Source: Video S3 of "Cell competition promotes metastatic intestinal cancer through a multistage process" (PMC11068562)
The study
The authors aggregate clumps of wild-type mouse liver progenitor (cholangiocyte) organoids with clumps of mouse small intestinal cancer organoids (Apc, Kras G12D, Trp53 mutant) to form mixed 3D organoids, a model for liver metastasis, and compare them with pure organoids.

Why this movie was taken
To follow cell-cycle progression of the wild-type liver cells live. These cells come from FUCCI2 reporter mice: nuclei with hCDT1-mCherry (magenta) are in G1, nuclei with hGeminin-mVenus (yellow) are in S-G2-M. Cancer cells carry Dendra2 (green) and no cell-cycle reporter. Left panel: pure wild-type organoid ("WT pure"); right panel: mixed organoid ("Mixed"). Confocal z-stacks (5 µm steps, 20x objective), shown as projections, one every 2 h; the printed clock runs from 0 to 78 h. No scale bar is visible in the first and last frames.

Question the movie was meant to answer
How does the cell-cycle state of wild-type liver cells behave over time in organoids with and without cancer cells?

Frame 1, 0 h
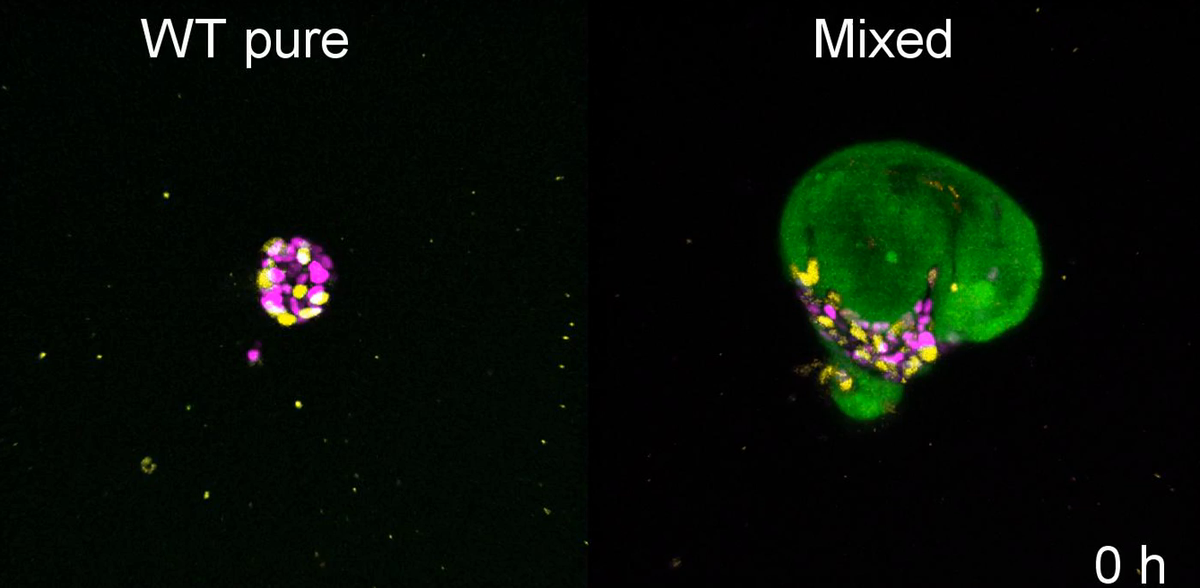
Wild-type cholangiocyte progenitors normally form a single-layered epithelial cyst around a lumen, and the cyst expands as its cells divide in response to growth factors. In the mixed organoid they share an epithelium with cancer cells whose Apc, Kras and Trp53 mutations are known to drive Wnt and mitogen signalling and weaken checkpoints. FUCCI2 reads the cell cycle through protein degradation: hCDT1-mCherry builds up in G1 and is destroyed in S phase, while hGeminin-mVenus builds up from S phase and is destroyed at the end of mitosis. The experiment asks whether cancer neighbours change how wild-type cells move through this cycle.

At the start, both wild-type populations appear to be cycling asynchronously. The pure organoid is a small, compact ball with G1 and S-G2-M nuclei intermingled; several nuclei carry both reporters, probably at the G1/S transition, though overlap in the projection could look the same. In the mixed organoid, wild-type cells form a band between a large Dendra2-positive cancer dome and a smaller cancer bulge. Both reporter states are present, with hGeminin somewhat more abundant, so contact has not visibly arrested them as a group. Some grainy, irregular hGeminin patches at the band's edges could be cells in mitosis, S-G2-M nuclei curved around the bulge, or debris. One frame cannot show cycling speed or cell loss.

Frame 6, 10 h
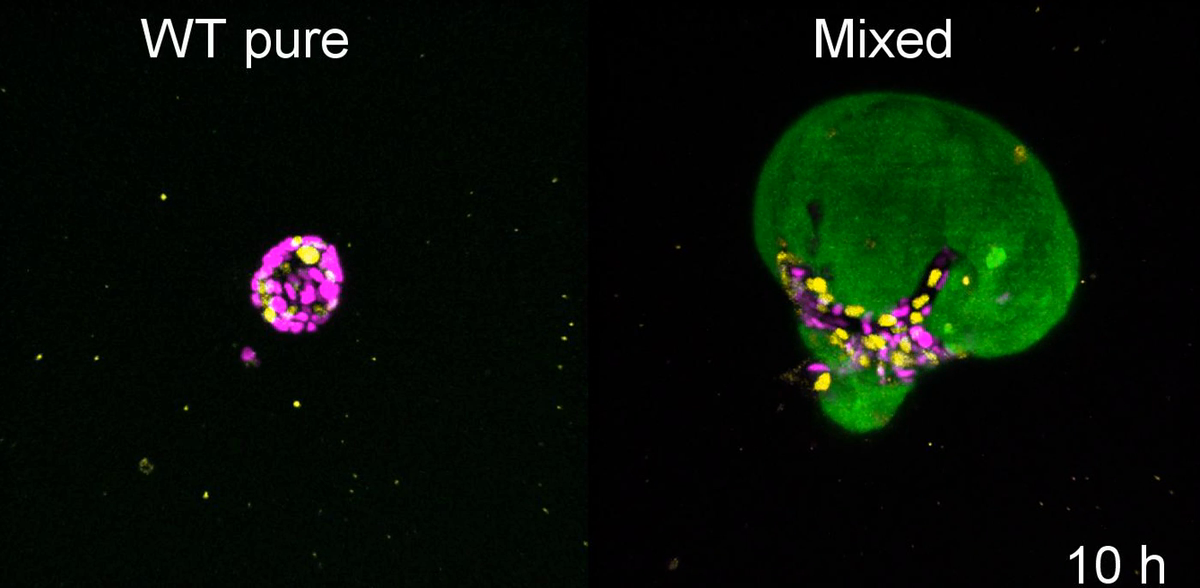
The wild-type cells are still cycling in both organoids, but their phase balance now differs. In the pure organoid most nuclei read as hCDT1-positive G1 from 2 h and stay there, with a few in S-G2-M. This probably reflects cells leaving mitosis together, since nuclei also become more numerous, but hCDT1 is already bright at 2 h with no reporter-dark stage caught, so turning of the small ball in view could contribute. The cyst widens by only about 15%.

Beside the cancer cells, many wild-type nuclei hold or gain hGeminin, most strikingly around 6 h, so contact has not stopped S-phase entry. Some then appear to divide: the hGeminin nucleus at the tip of the inner arm gives way to a reporter-dark gap by 8 h, with weak hCDT1 there at 10 h, as expected in early G1. The lone hGeminin cell in the dome wall also goes dark by 10 h, but death or displacement could explain that. Curved hGeminin nuclei wrapped around the small cancer bulge show that wild-type cells cycle there too.

The cancer dome widens by roughly a quarter, probably from lumen swelling plus proliferation, and the wild-type band looks sparser and more stretched.

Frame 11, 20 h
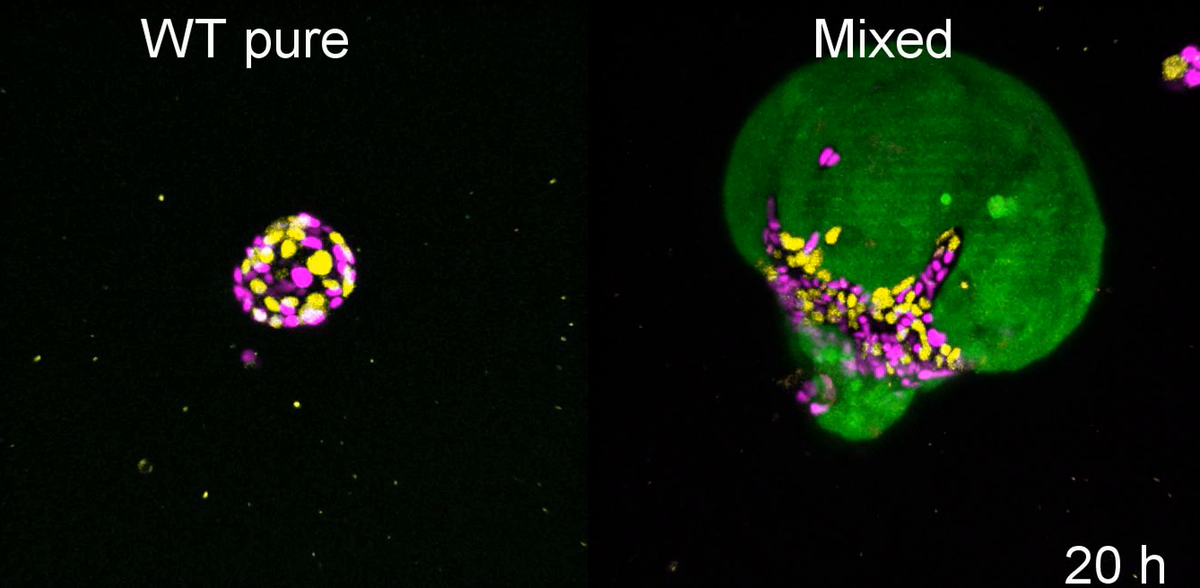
The wild-type cells complete another part of their cycle in both organoids. In the pure cyst, the largely G1 population re-enters S phase: nuclei carrying both reporters become common at 12-16 h, as expected at G1/S, and hGeminin nuclei are widespread by 20 h. The cyst grows about 20% in diameter, probably from added cells and lumen expansion.

Beside the cancer cells, division is now better supported. The dark gap in the dome wall gains hCDT1 at 12 h and resolves into two adjacent G1 nuclei, so the lone hGeminin cell noted earlier most likely divided rather than died. Along the inner arm, hGeminin nuclei give way to a row of hCDT1 nuclei by 16 h, and those at its tip gain hGeminin by 20 h. The band becomes more crowded with nuclei, so its earlier sparseness probably partly reflected reporter-dark early-G1 cells, not loss.

A separate clump of reporter-positive wild-type cells drifts into view from 16 h. It still lies clear of the mixed organoid, so its mixed hGeminin and hCDT1 nuclei are not yet in contact with cancer cells.

The cancer dome still expands, but its wild-type neighbours show no collective arrest yet.

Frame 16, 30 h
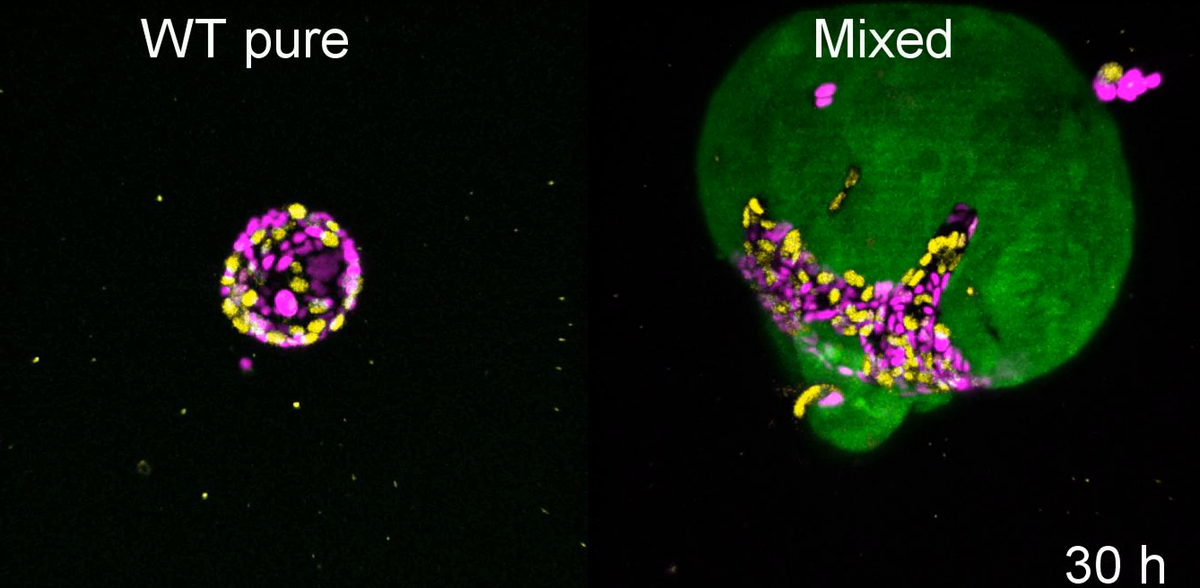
Wild-type cells finish another division round in both organoids, and contact with cancer cells still does not block the cycle. In the pure cyst, the large hGeminin nuclei seen at 20 h give way to smaller, more numerous, mostly hCDT1-positive nuclei by 26 h. Many regain hGeminin by 30 h, and the cyst is about 20% wider.

In the cancer dome, one wild-type cell at the band's edge shows a near-complete cycle. Its hGeminin spreads into a grainy patch at 22 h, as expected after nuclear envelope breakdown. A reporter-dark gap follows at 24 h, then an hCDT1-positive pair, which switches to hGeminin by 30 h, so G1 lasted only about 6 h. The arm's tip also goes dark at 28 h, roughly 20 h after its earlier apparent division. In contrast, the isolated pair higher in the dome has stayed in G1 since about 12 h, so any slowing is cell-by-cell so far.

The separate wild-type clump, mostly hCDT1-positive, is reached by the expanding dome at about 30 h, so its cells are only now coming up against the cancer epithelium.

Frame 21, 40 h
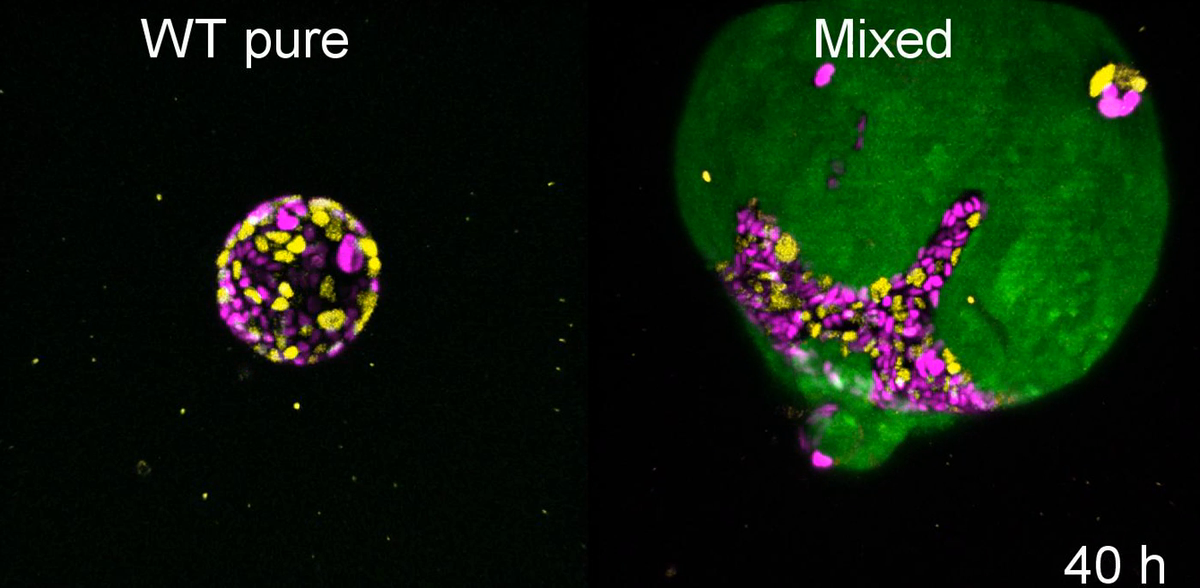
Wild-type cells pass through another wave of S phase and division in both organoids, but those packed into the band beside the cancer now lean toward G1. In the pure cyst, hGeminin nuclei become abundant by 34-38 h, then many give way to weakly hCDT1-positive nuclei by 40 h, as expected after mitosis. The cyst widens by about 20%.

In the cancer dome, the isolated hGeminin pair divides: hGeminin disperses in one cell at 36 h, both spots are dark at 38 h, and weak hCDT1 returns at 40 h as two pairs. If these are the daughters followed from 24 h, their cycle took about 14 h. The inner arm, rich in hGeminin at 30 h, fills with hCDT1 nuclei.

The dome widens about 14% while the band gains little area and its nuclei look small and crowded, so compression could be prolonging G1. Synchronized mitotic exit could look the same. The higher pair remains in G1 after roughly 28 h.

The wild-type clump that began outside now overlaps the dome's edge, from about 32-34 h, and one of its nuclei passes from both reporters at 36 h to hGeminin by 38 h, as expected at S-phase entry. Whether it has joined the epithelium or only lies against it cannot be told in a projection.

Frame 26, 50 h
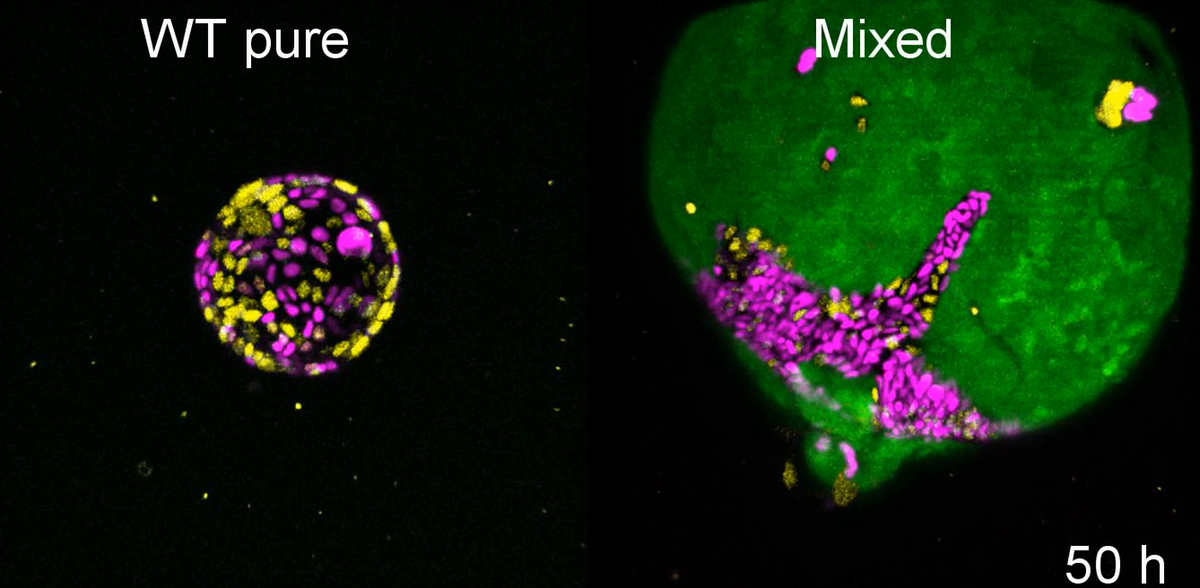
The wild-type cells packed beside the cancer now accumulate in G1, while the pure cyst keeps cycling. In the cyst, hGeminin nuclei remain common as other cells pass through G1, and its diameter grows by about 23%.

In the mixed organoid, the inner arm is almost entirely hCDT1-positive by 44-46 h and its outer part is still so at 50 h. hCDT1 brightens across the band, as expected when cells stay in G1 and the reporter builds up. Synchronized mitotic exit, my alternative at 40 h, now fits less well: the isolated daughters in the dome, back in G1 at about 40 h, begin regaining hGeminin from 46 h, and at least three show it by 50 h.

Cancer contact alone therefore does not impose the delay. Crowding within the band probably contributes, perhaps through reduced YAP activity, though neither force nor YAP is measured. The delay is incomplete: hGeminin persists at the band's outer end and reappears near the arm's base. The higher pair remains in G1.

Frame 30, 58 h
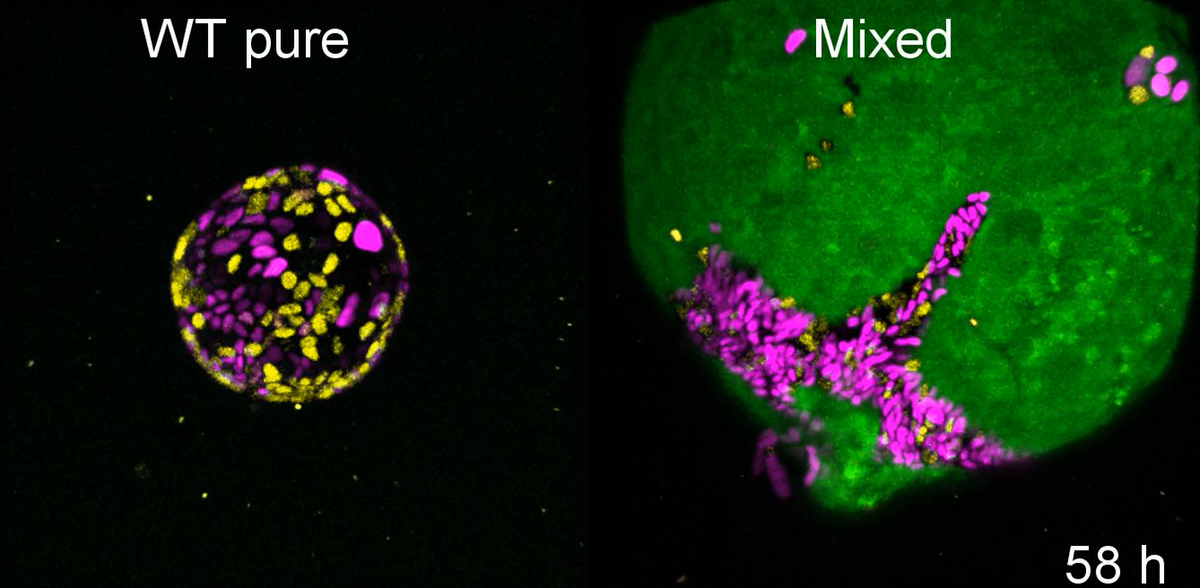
The wild-type cells in the band mostly stay in G1, whereas the pure cyst keeps proliferating. In the cyst, weakly hCDT1-positive nuclei appear in neighbouring groups, first near its base and then along one side, as expected after local clusters of cells divide. S-G2-M nuclei remain common elsewhere, and its diameter grows by about 16%. One very large nucleus stays in G1, perhaps a polyploid cell that has stopped cycling.

In the mixed organoid, the inner arm's tip has now been hCDT1-positive for about 14 h. At the band's outer end, hGeminin nuclei largely give way to weak hCDT1, so cells that finish division there are probably joining the G1 pool. Scattered hGeminin near the arm's base shows that the delay is still incomplete.

The isolated cells in the dome differ again: all four daughters now appear to have entered S phase, and one turns dark at 56 h, about 18 h after the previous dark phase, consistent with another division, though death is possible. This strengthens the case that band-specific conditions, not cancer contact alone, favour G1. The higher, long-lived G1 spot remains an exception.

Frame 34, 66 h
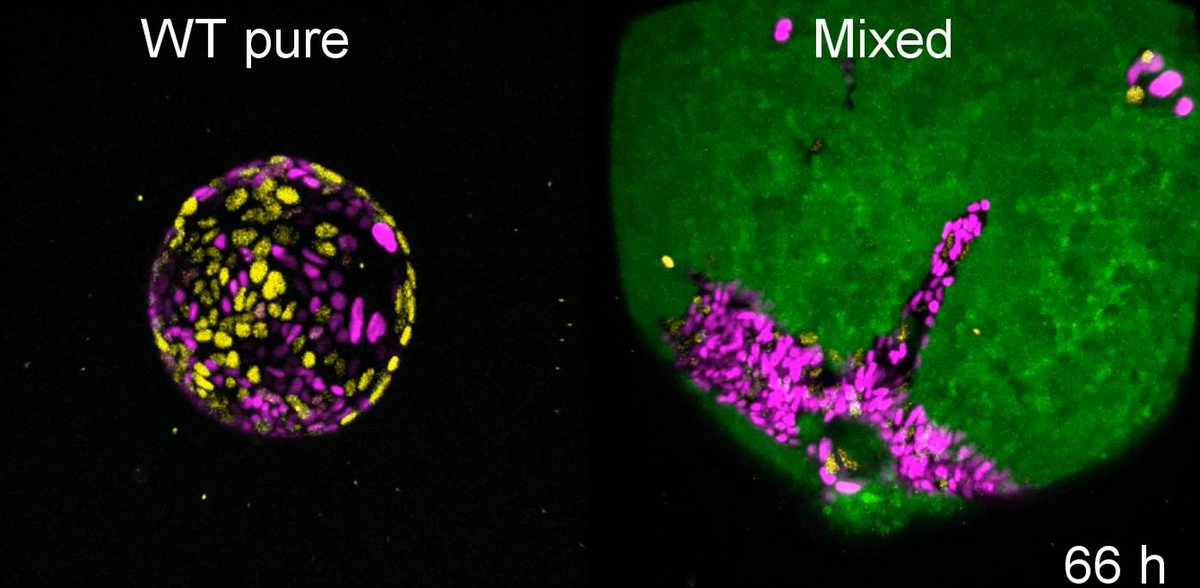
The band's wild-type cells move further into G1, while the pure cyst keeps cycling. In the cyst, many nuclei on the flank that held weak hCDT1 at 58 h carry hGeminin by 66 h, as expected if recent daughters re-enter S phase quickly. Its diameter grows about 15%, while the very large nucleus stays in G1.

Beside the cancer, the hGeminin cells at the arm's base largely disappear between 62 and 66 h. They leave a reporter-dark stretch with few hCDT1 nuclei, so early G1 after division or cell loss could explain it. hCDT1 strengthens at the band's outer end, supporting continued G1.

At the free lower edge, stretched nuclei draw in around a small cavity and at least two gain hGeminin, so S-phase entry remains possible near the cancer.

In the dome, the cell that went dark at 56 h probably divided, because weak hCDT1 appears in its gap from 60 h and brightens by 66 h, more slowly than after the earlier division. Its sister also goes dark at 60 h, about 22 h after the previous dark phase, and has not yet regained clear hCDT1. The lower pair differs: its hGeminin turns grainy and one cell loses it by 66 h without hCDT1 following, so death or displacement is plausible there.

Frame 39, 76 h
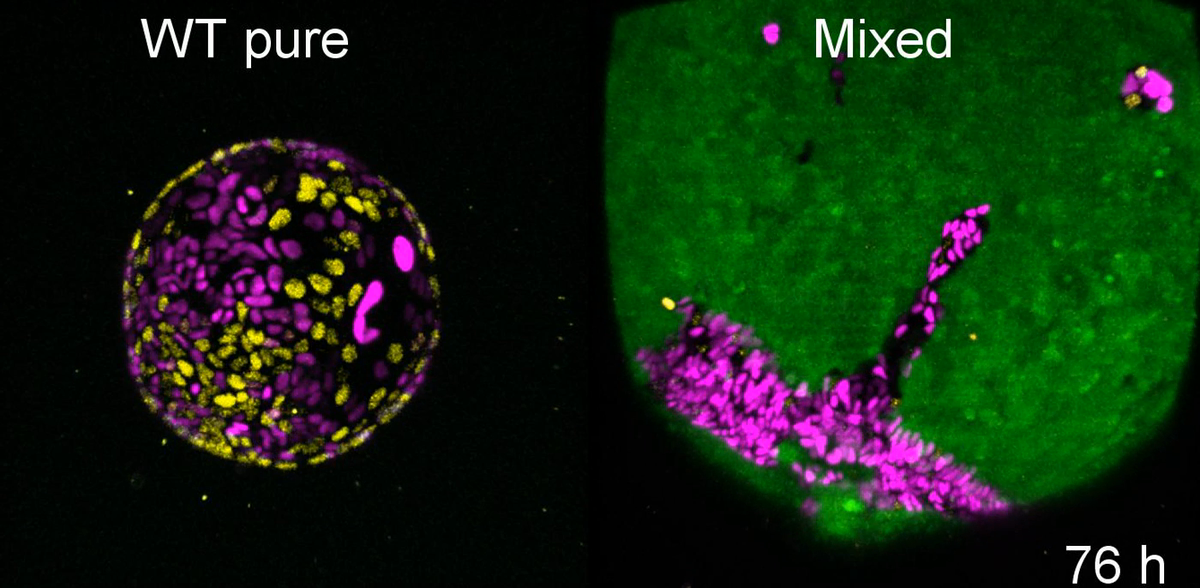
The contrast sharpens: nearly the whole wild-type band is now in G1, while the pure cyst keeps dividing in local waves. In the cyst, many hGeminin nuclei on one flank give way to weakly hCDT1-positive nuclei by 72-74 h, which brighten by 76 h, as expected after mitosis and early G1. Cells nearer its base move into S-G2-M, and its diameter grows by about 20%. The very large nucleus remains in G1.

Beside the cancer, hGeminin at the lower edge turns grainy and disappears by about 74 h as the cavity narrows and hCDT1 nuclei fill the area. These cells probably divided, though loss is possible. Little hGeminin replaces it, so S-phase entry has become rare. The band still has densely packed nuclei, which suggests prolonged G1 more than wholesale elimination. However, the lower arm stays sparse, making local loss or displacement likelier there than a brief dark early G1.

The isolated dome cells take two paths. The upper gap keeps weak hCDT1 nuclei, as expected of daughters in G1, whereas the lower pair loses its last hGeminin by 72 h and leaves a gap with no hCDT1, suggesting loss. In the clump now enclosed by the dome outline, most nuclei hold hCDT1. Its two small, round, grainy hGeminin bodies have barely changed since about 52 h, so they are more likely dying cells or remnants than cycling ones.

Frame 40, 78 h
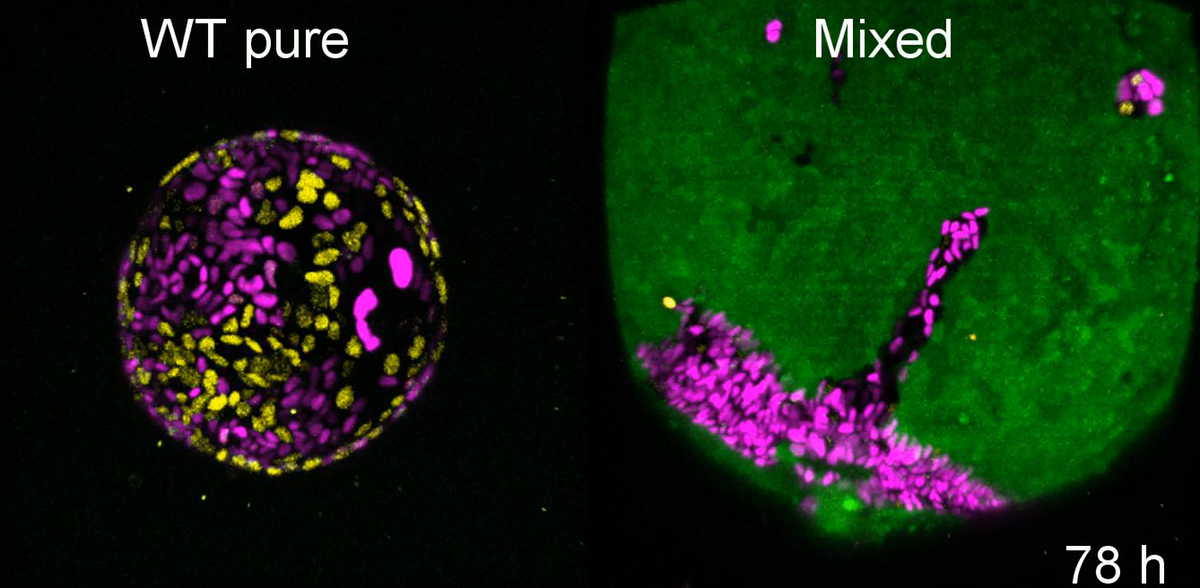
The movie ends with the wild-type band held in G1, or in quiescence, which hCDT1 also marks, while the pure cyst still cycles. In the cyst, the flank that divided by 74 h keeps its hCDT1, and a few of its nuclei now show faint hGeminin as well, as expected if the first cells are re-entering S phase, though overlap in the projection is possible. Elsewhere S-G2-M nuclei stay abundant, and the cyst widens by about 4%.

Beside the cancer, the band and arm barely change: densely packed nuclei keep strong hCDT1 and almost none gains hGeminin. The sparse stretch of the lower arm stays largely unfilled about 12 h after its hGeminin faded, favouring local loss or displacement. In the dome, the upper gap still holds weak hCDT1 nuclei, so those daughters remain in G1, while the lower gap stays unlabelled, again suggesting loss. The enclosed clump keeps its hCDT1 nuclei and fading grainy hGeminin remnants.

Prolonged G1 therefore dominates in the band, with loss at its fringes. Crowding or signals from cancer cells could cause it; the movie cannot tell which, nor whether the arrest is reversible.

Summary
Wild-type liver progenitors normally cycle as a single-layered epithelium, expanding a cyst as they divide. FUCCI2 marks G1, or quiescence, by hCDT1 accumulation and S-G2-M by hGeminin. At 0 h both populations mixed these states. The pure cyst passed through a G1-rich phase around 2-10 h, re-entered S phase by 20 h, then kept dividing in local waves, reaching roughly four times its starting diameter by 78 h.

The wild-type band beside the Dendra2 cancer cells also cycled at first: hGeminin was abundant at 20-30 h, and one dome lineage apparently completed a cycle in about 14 h. From about 40 h, band nuclei packed together and shifted toward G1. hGeminin fell from nearly 40% of the mixed organoid's reporter-positive area at 30 h to about 15% at 50 h, 5% at 66 h and 1% at 78 h. That reporter-positive area hardly grew after 50 h, while nuclei in the pure cyst became more than twice as numerous. By 78 h the band was nearly all hCDT1-positive while the cancer dome had widened greatly.

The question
Without cancer cells, wild-type cells keep cycling: S-G2-M nuclei make up about half of the cyst through 78 h. With cancer cells, they cycle initially, then most accumulate in G1 or quiescence from about 40-50 h. The frames at 20, 50, 66 and 78 h show this divergence. Loss of hGeminin is unlikely to reflect masking by Dendra2, since it was clear in the same band at 20 h.

The movie answers the descriptive question clearly for this pair of organoids, but only partly overall. It shows one organoid per condition, and cannot establish whether cancer signals, crowding or competition for growth factors cause the change, whether it is reversible, or how much death contributes. A later modelling paper on these experiments describes more wild-type cells in G1 and G0 in mixed organoids, with EdU and pH3 agreeing, notes that nutrients were abundant, and proposes competition for secreted ligands [PMC13535163]; the movie does not test that proposal.

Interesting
1. The delay varies by position. Sparse wild-type cells in the dome re-entered S phase at 46-56 h, and the upper two apparently divided at 56-60 h, while the crowded band leaned toward G1. Exceptions weaken a simple density rule: one sparse pair stayed in G1, and a small wild-type clump that drifted in from outside, met the dome at about 30 h and ended within its outline was mostly held in G1 after 52 h. Local density may matter more than contact; low to moderate confidence. Staining for YAP and p27, varying the cell ratio, or activating YAP would test this.

2. The inner arm lost many nuclei near its base by 66 h and stayed sparse at 78 h. In the dome, one pair's hGeminin turned grainy and faded to a gap that never gained hCDT1, whereas the neighbouring gap did regain weak hCDT1. Some cells may be eliminated or displaced at thin fringes, but a dark gap alone does not show death; moderate confidence. A caspase reporter and a constitutive wild-type membrane label would distinguish death, extrusion and reporter darkness.

3. The pure cyst contains very large, strongly hCDT1-positive nuclei. One oval nucleus stays in G1 throughout the later movie and could be polyploid and out of the cycle; its size is clear, but the ploidy is a guess. The lobed, curved one at 78 h is probably two nuclei, because two elongated nuclei lie side by side there at 62-66 h before their outlines join. DNA-content measurement, membrane labelling, EdU and p21 staining would test it.

